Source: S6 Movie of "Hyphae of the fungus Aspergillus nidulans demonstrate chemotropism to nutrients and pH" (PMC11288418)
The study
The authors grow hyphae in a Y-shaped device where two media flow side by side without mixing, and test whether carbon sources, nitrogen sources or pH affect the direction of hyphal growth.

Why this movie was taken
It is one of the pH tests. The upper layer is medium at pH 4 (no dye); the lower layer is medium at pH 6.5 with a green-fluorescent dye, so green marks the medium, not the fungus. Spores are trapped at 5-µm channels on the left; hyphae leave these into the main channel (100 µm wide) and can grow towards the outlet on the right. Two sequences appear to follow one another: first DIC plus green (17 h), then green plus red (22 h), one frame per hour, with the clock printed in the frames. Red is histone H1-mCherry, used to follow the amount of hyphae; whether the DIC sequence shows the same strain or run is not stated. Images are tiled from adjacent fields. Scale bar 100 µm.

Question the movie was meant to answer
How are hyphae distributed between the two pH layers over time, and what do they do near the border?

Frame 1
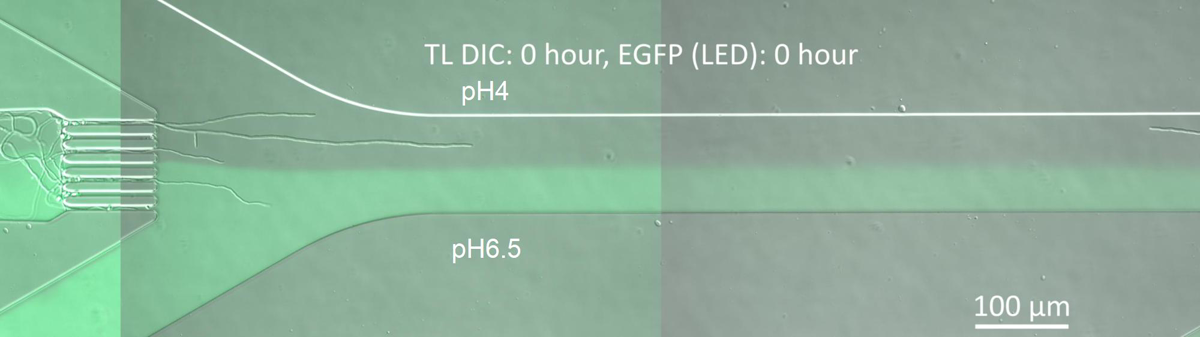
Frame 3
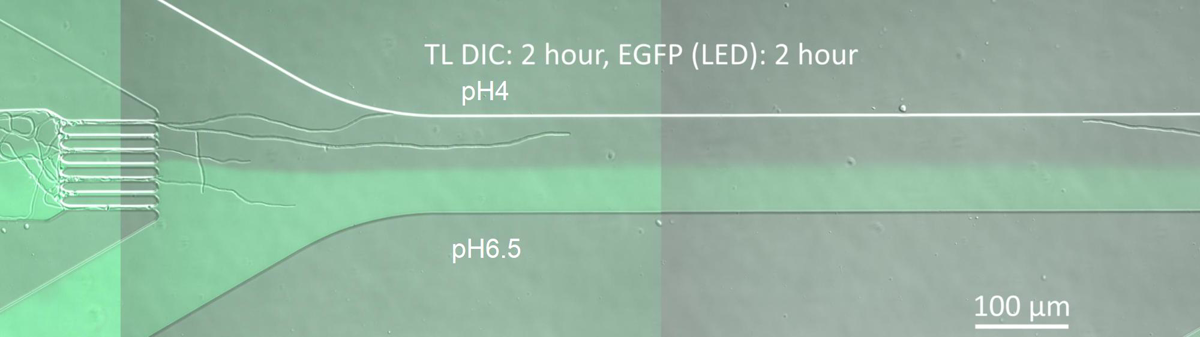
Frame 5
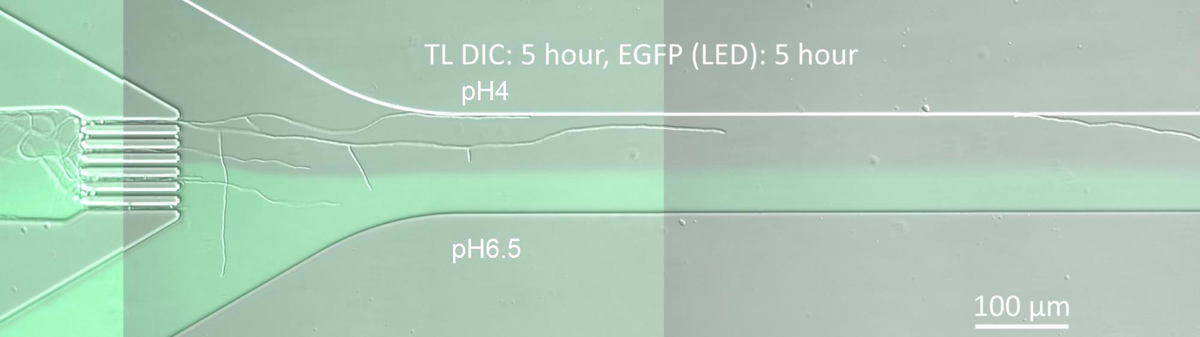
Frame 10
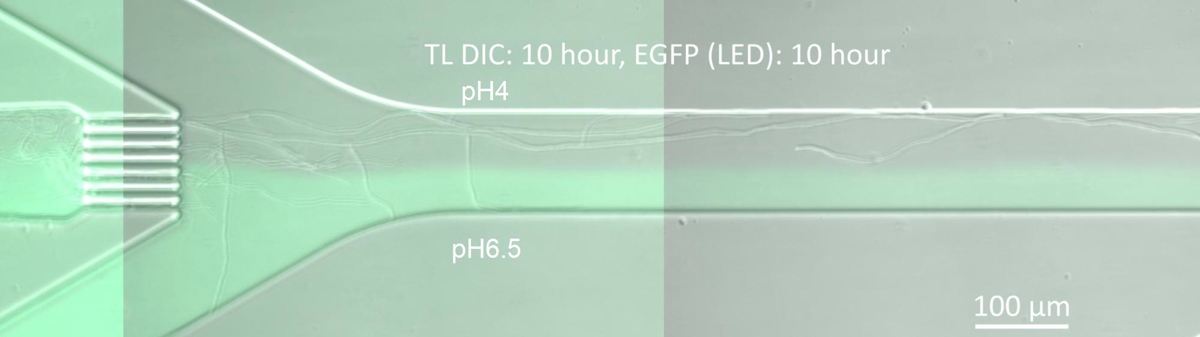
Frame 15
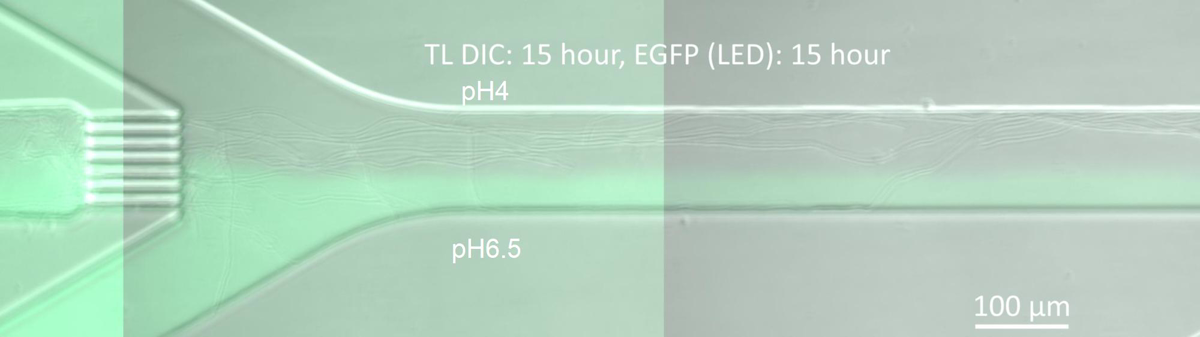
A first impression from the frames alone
The pH 4 inlet triangle stays almost empty while the pH 6.5 one is colonised, opposite to the pH 4 majority in the straight channel. Seen: the first and second branches, the slow fan and finally a fast hypha running up the inlet occupy the pH 6.5 triangle. The pH 4 triangle holds almost no hyphae or nuclei throughout; only a few nuclei approach its edge from about mCherry hour 16. The notes treat pH 4 as the favoured layer, but at the entrance the asymmetry is reversed. Inference: position-dependent branching side, local flow or avoidance of neighbours may set the distribution more than one pH preference does. Avoidance of fresh, unmodified pH 4 medium is another possibility. The device looks close to symmetric here, so it provides an internal comparison.

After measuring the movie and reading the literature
Fungus leaves acid entrance corner almost empty
In one device the fungus filled the near-neutral entrance corner and left the acid corner almost empty while most of it grew in the acid layer downstream; the cause was not tested, and none of the five other movies, which use other media, ends with as clear a mismatch.

The decisive tests, swapping the media, imaging entrances with the same medium on both sides, repeating plain wild type at pH 4/6.5 and mapping flow, could not be run. What follows is a confirmed pattern in one device with an untested cause.

Seen: the pH 6.5 triangle holds more nuclei than its mirror-image pH 4 triangle in 23 of 23 fluorescence frames, including all 18 free of wall glow: 33 vs 0 at 10 h and 86 vs 3 at 22 h. In the straight channel the pH 4 half leads, 152 vs 27 and 290 vs 160. DIC of the same run agrees: cover of the lower triangle rises from 17 to 54%, while the upper does not rise. The reversal is confined to the triangles; the core between them favours pH 4 at 10 h (64 vs 46) and is even at 22 h.

Repeats: a mismatch between triangle and channel lasts through most of 1 of 5 other movies, S3, and closes by its end; short early mismatches occur in 3 of 5, S1, S2 and S4, the last two weak. None is pH 4 vs 6.5. Of seven still panels of such devices, the pH 4 triangle is occupied in 6 and the fuller one in 4. They carry mutations or organic acids, so they make general avoidance of pH 4 less likely without excluding it in plain wild type.

Inferred: local history. Leading hyphae ran downstream in pH 4 before filming. All 4 early laterals point down and 3 reach the lower wall, which chance could give. Spore channels opening into pH 6.5 carry more red late, 1,510 vs 340, but little more early, 721 vs 548. Against this reading, the first occupant of the pH 6.5 triangle is a lateral of an upper hypha, so channel load does not explain the start; and the top channels, loaded throughout, sent nothing into the pH 4 triangle for about 14 h. Then 1 lateral crossed it to the wall. Negative autotropism, known in other fungi, fits the laterals but not the long-empty free corner. The dye border shifts 10-15 µm toward pH 4 only after the fan has begun, but flow was not measured.

The paper's stills crop most of the triangles and its tip plot covers only -50 to +50 µm, so this asymmetry is partly visible but not reported. It concerns one run and does not challenge the replicated tip counts in Fig 4A (n = 3). What is new is a count in one device, not a mechanism.

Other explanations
Negative autotropism or space filling, about 0.2. For: 4 of 4 early laterals point away from the upper hyphae toward the wider free space. Against: the pH 4 triangle was also free and stayed unentered for about 14 h; later laterals were not counted.
Avoidance of fresh pH 4 medium or entrance-specific preference for pH 6.5, about 0.12. For: 3 of 4 early laterals cross freely into pH 6.5; the pH 4 triangle stays empty; no plain wild-type replicate without additive was seen to contradict it. Against: of seven still panels of pH 4 vs 6.5 devices, the pH 4 triangle is occupied in 6 and fuller than the other in 4 (details under source paper). These are eye readings of cropped single times, with mutants or organic acids. The 1 late lateral also crosses it.
Local flow or border asymmetry, about 0.15. Flow was not measured. The dye border at x=215 moves from about y=165 to 150-156 (10-15 µm toward pH 4) from mCherry 13 h, after the fan began, so it is more likely a result, but an earlier flow bias is not excluded. Hyphae enter inlets in S1, S2, S4 and S5.
Imaging artefact, below 0.03: sharp nuclei frames and DIC agree.

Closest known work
PMC11288418 (source, opened) is nearest: same run, pH 4 preference by tips and fluorescence, and ΔteaA/ΔteaR elongating upstream at the spore-channel exit. Left as new: only the count of the two entrance triangles in this one device.
PMC12109565 (opened, passages): branching, directional memory and negative autotropism in microfluidic structures. Same kind of non-chemical control; other fungi (Pycnoporus, Neurospora, Armillaria), no two-layer medium.
PMC6613077, PMC2728830 and PMC10128062 were seen only as search entries, not opened: Neurospora growth in constraining geometry; a review of hyphal orientation; pH and chemotropism in Fusarium oxysporum.
None of five searches returned this entrance asymmetry; that is a limited search.

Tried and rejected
Wall-glow frames (18, 20, 21, 23, 33) gave up to 29 spots in the empty triangle and are not used for numbers. A steepest-gradient border detector was confounded by walls and replaced by a half-height one. DIC texture cover has a wall offset, often 10-30%, and is brighter on one wall, so small differences (S2 early, S4 at 0 h) are weak; it does find filled triangles in S1, S2, S4 and S5 at 97-100%. Nuclei in packed spore channels could not be separated, so integrated red was used. S3 begins with hyphae already in its upper triangle. Withdrawn from the first version: that other pH 4 devices 'usually' refute avoidance (now counted), that the core is simply balanced, and that 381 vs 338 at 22 h weakens the pH 4 preference: that split is by geometry, not by dye, and is biased against pH 4 in the straight channel.

